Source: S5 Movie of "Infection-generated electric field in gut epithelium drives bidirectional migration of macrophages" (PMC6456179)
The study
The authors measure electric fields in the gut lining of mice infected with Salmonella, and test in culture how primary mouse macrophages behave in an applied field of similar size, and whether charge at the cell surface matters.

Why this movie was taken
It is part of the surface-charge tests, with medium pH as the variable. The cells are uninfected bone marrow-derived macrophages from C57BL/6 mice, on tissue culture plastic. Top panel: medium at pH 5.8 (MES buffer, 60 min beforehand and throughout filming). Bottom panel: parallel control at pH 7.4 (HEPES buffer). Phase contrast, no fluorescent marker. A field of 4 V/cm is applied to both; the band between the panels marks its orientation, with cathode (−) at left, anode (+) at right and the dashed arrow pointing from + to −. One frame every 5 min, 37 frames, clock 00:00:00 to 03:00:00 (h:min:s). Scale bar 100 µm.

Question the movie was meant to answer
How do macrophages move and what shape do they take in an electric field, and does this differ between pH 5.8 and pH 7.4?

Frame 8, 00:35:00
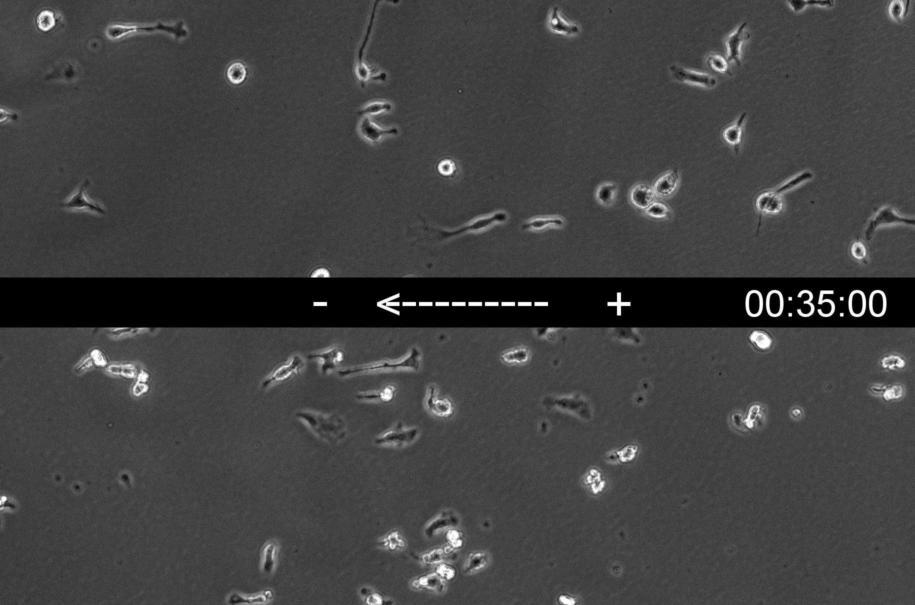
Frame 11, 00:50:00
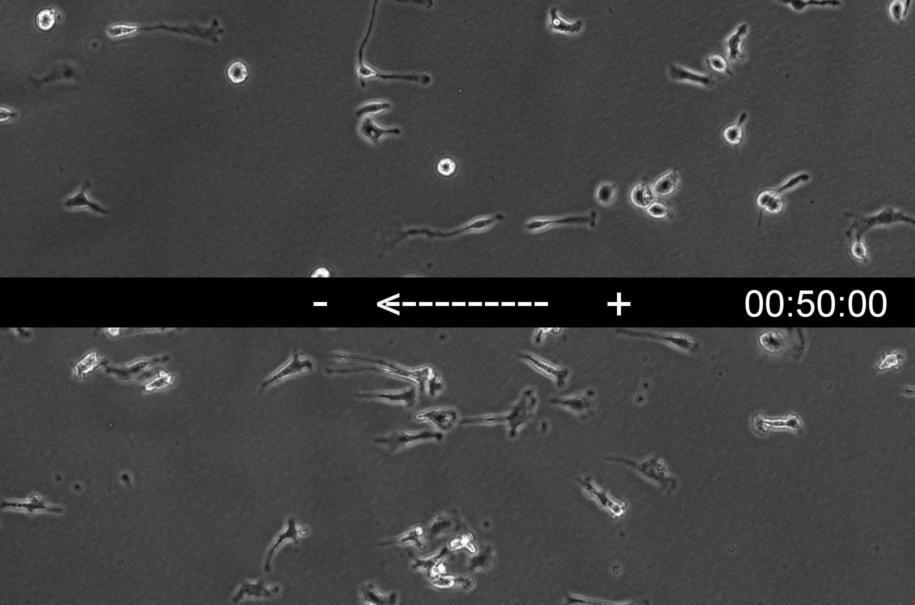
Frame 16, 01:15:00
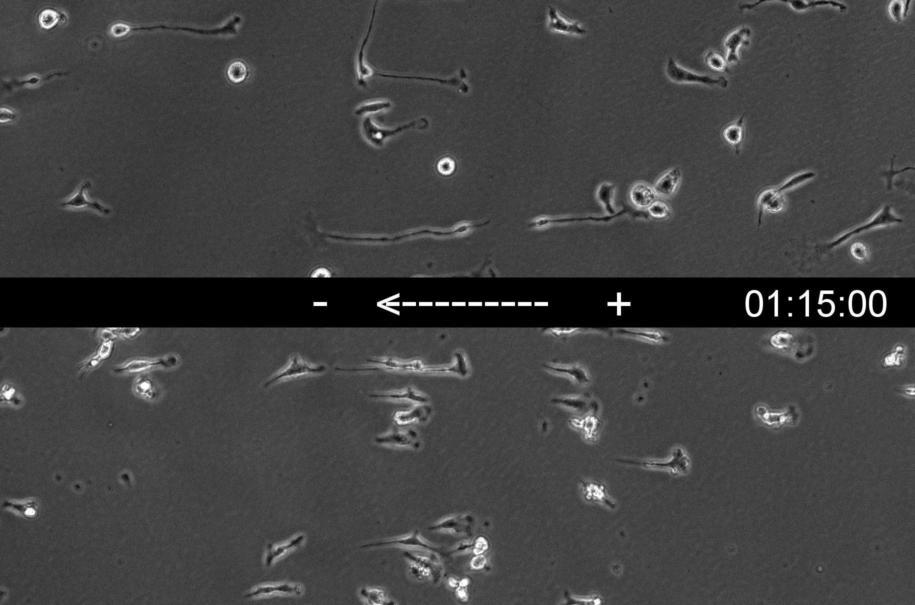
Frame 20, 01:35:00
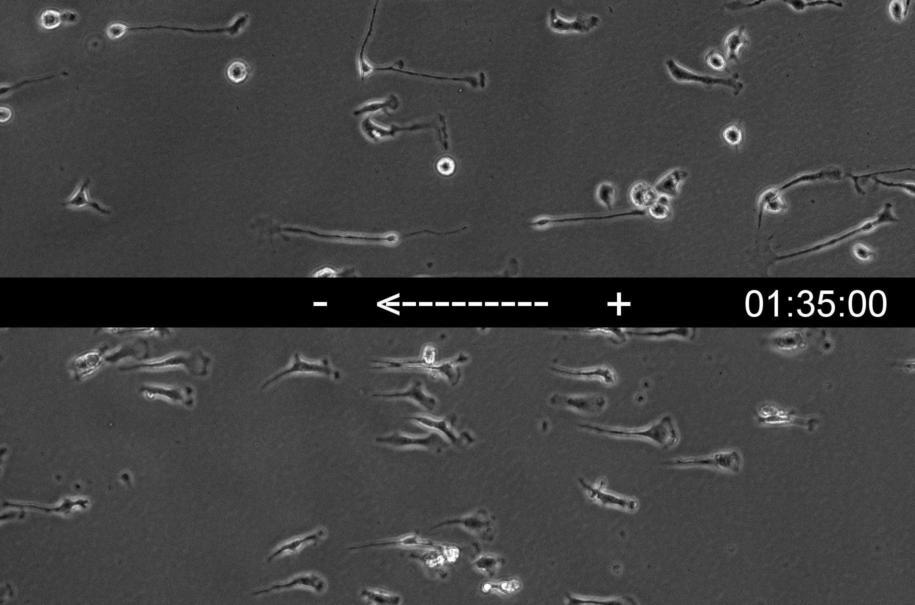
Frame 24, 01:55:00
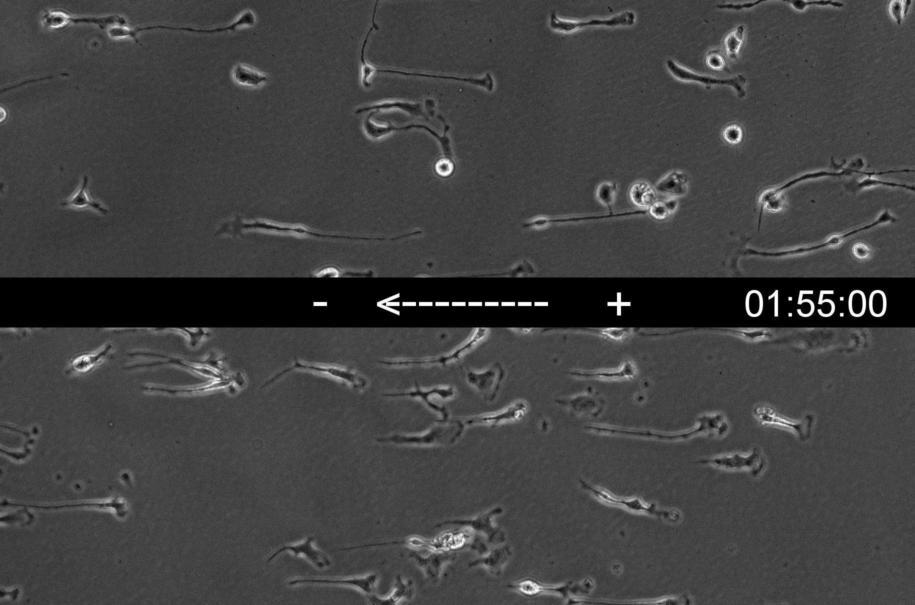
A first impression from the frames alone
In acid, the two ends look like different kinds of front: splayed, branched tips toward the cathode travel, while small compact feet toward the anode mostly do not. Seen: the spindle cell (frames 7-24) and the stellate cell (from about frame 13) carry forked, finely branched cathode-side tips, and their bodies follow. Most anode-facing processes end in a small club or foot and lengthen from nearly fixed bodies. Known: in other galvanotactic cells, competing front and rear pathways can be biased to opposite poles, and inhibiting one can reverse direction. Inference: acid may weaken the dominant anode programme and expose a second, cathode-directed protrusion type, instead of merely randomising one front. The sample is small, and a few cells do slide anodeward late, one behind a broad front.

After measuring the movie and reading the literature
In acid, some cathode-facing fronts are faint fans
In one field of acid-treated macrophages under an electric field, 3 of 5 cells reaching toward the negative pole led with a faint, spread-out front, and none of 10 reaching toward the positive pole had a front that faint and even.

First, what failed or could not be tested. Scoring was not blind. Tip type did not significantly predict travel (4/5 or 3/5 cathodal against 2/9 anodal bodies; p=0.09 or 0.27). Forking does not separate the poles. No other movie shows the acid condition. The proposed mechanism has no actin, PI3K or myosin marker and no inhibitor in acid.

What is seen: at pH 7.4 macrophages crawl to the anode behind a compact, often T-shaped front with a thin tail. At pH 5.8 many push a foot toward the anode, but in 7 of 9 scored cells the body moved little. Five cells extend toward the cathode. Of these, 3 of 5 led with a faint, even tip (intensity spread below 6), against 0 of 10 anodal tips. Two, the spindle and the stellate cell, are clear wide fans. Group medians differ in darkness (-15 against -26, p=0.0013) and spread (5.7 against 13.4, p=0.0027).

These numbers have weaknesses. Points and frames were chosen by hand, with cathodal points inside the fan and anodal points on the foot. A wider window and fuller frame set weakened the darkness difference to p=0.028. Two cathodal tips overlap the anodal range in spread. Cathodal tips did not differ from pH 7.4 fronts in darkness (p=0.18), and acid anodal feet differed from pH 7.4 fronts in halo and spread, so they are not identical structures.

Two of the cathodal cells travelled far in view: the spindle body about 206 um in 75 min, the stellate body about 139 um. The flat cell left the frame, one cell stalled after entering and one never moved. Among anodal cells one moved about 91 um and another about 38 um.

One cell, the stellate one, carried a faint cathodal fan and a dark, fixed anodal club at once. That argues against a pure cell-to-cell difference, but rests on a single cell. Tip speed alone is an unlikely cause, since two anodal feet stayed dark while advancing. Spreading and adhesion differences remain a serious rival.

The source paper plots the cathodal minority (14%, S11 Fig) but, in the passages and figures seen, not front shape. S9 Fig's actin-dim cathodal ends in infected cells are my visual reading of another condition.

What remains is a small optical difference in one field, not found in print. Blind scoring of many acid-treated cells with actin staining would be the first test.

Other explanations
1) One kind of front whose look depends on spreading and adhesion, with flatter cells happening to be cathodal (about 30%). For: C4 starts flat and pale, several anodal cells start rounded, n is small. Against: C2 has both forms at once (1 cell).
2) Form follows advance versus stall (about 10%). For: C1 and C2 fans collapse late. Against: A1 and A2 feet are dark while advancing at similar speed.
3) Selection, placement or optical artefact (about 15%). For: hand-chosen points and frames, edge-cut cells, C4 in a shaded edge. Against: same frames, stable registration, equal noise; difference keeps its sign in two window definitions.
4) The reader's mechanism, acid exposing a separate cathodal pathway: a molecular version of the best explanation that this movie cannot test.

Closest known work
Nearest, opened: PMC6456179 (the source). Same cells and experiment; it reports the cathodal minority in acid. Left as new: only the faint form of the cathodal front in 3 of 5 cells.
PMC6036678 (passages opened): macrophages go to the anode, mostly Rho-family dependent; cathode- and anode-directed signalling through cGMP mentioned; no acid or tip shape.
PMC11006768 (passages opened): pH acts on adhesion and lamellipodia; no macrophage reversal in a field in the passages returned.
PMC8942472, PMC8201722, PMC3042415: search results only, not opened; Dictyostelium or osteoblast-lineage cells in electric fields.
From memory, not retrieved and untested here: keratocytes and fragments using competing pathways to opposite poles, and keratocyte reversal at low pH. If right, opposing fronts are a known idea.

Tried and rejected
Automatic tip tracking locked onto neighbours and missed pale fans, so positions were marked by hand. Automatic body tracking lagged on C1 and jumped from A4 to A3; both were re-measured with local halo peaks. Rejected: 'forked or branched' as the discriminating trait (anodal tips fork too). Not supported: 'tip type predicts travel' (p=0.09 or 0.27). Not run: blind scoring, and a count of cathodal fronts at pH 7.4. Ten searches found no report of cathodal versus anodal front shape in macrophages.

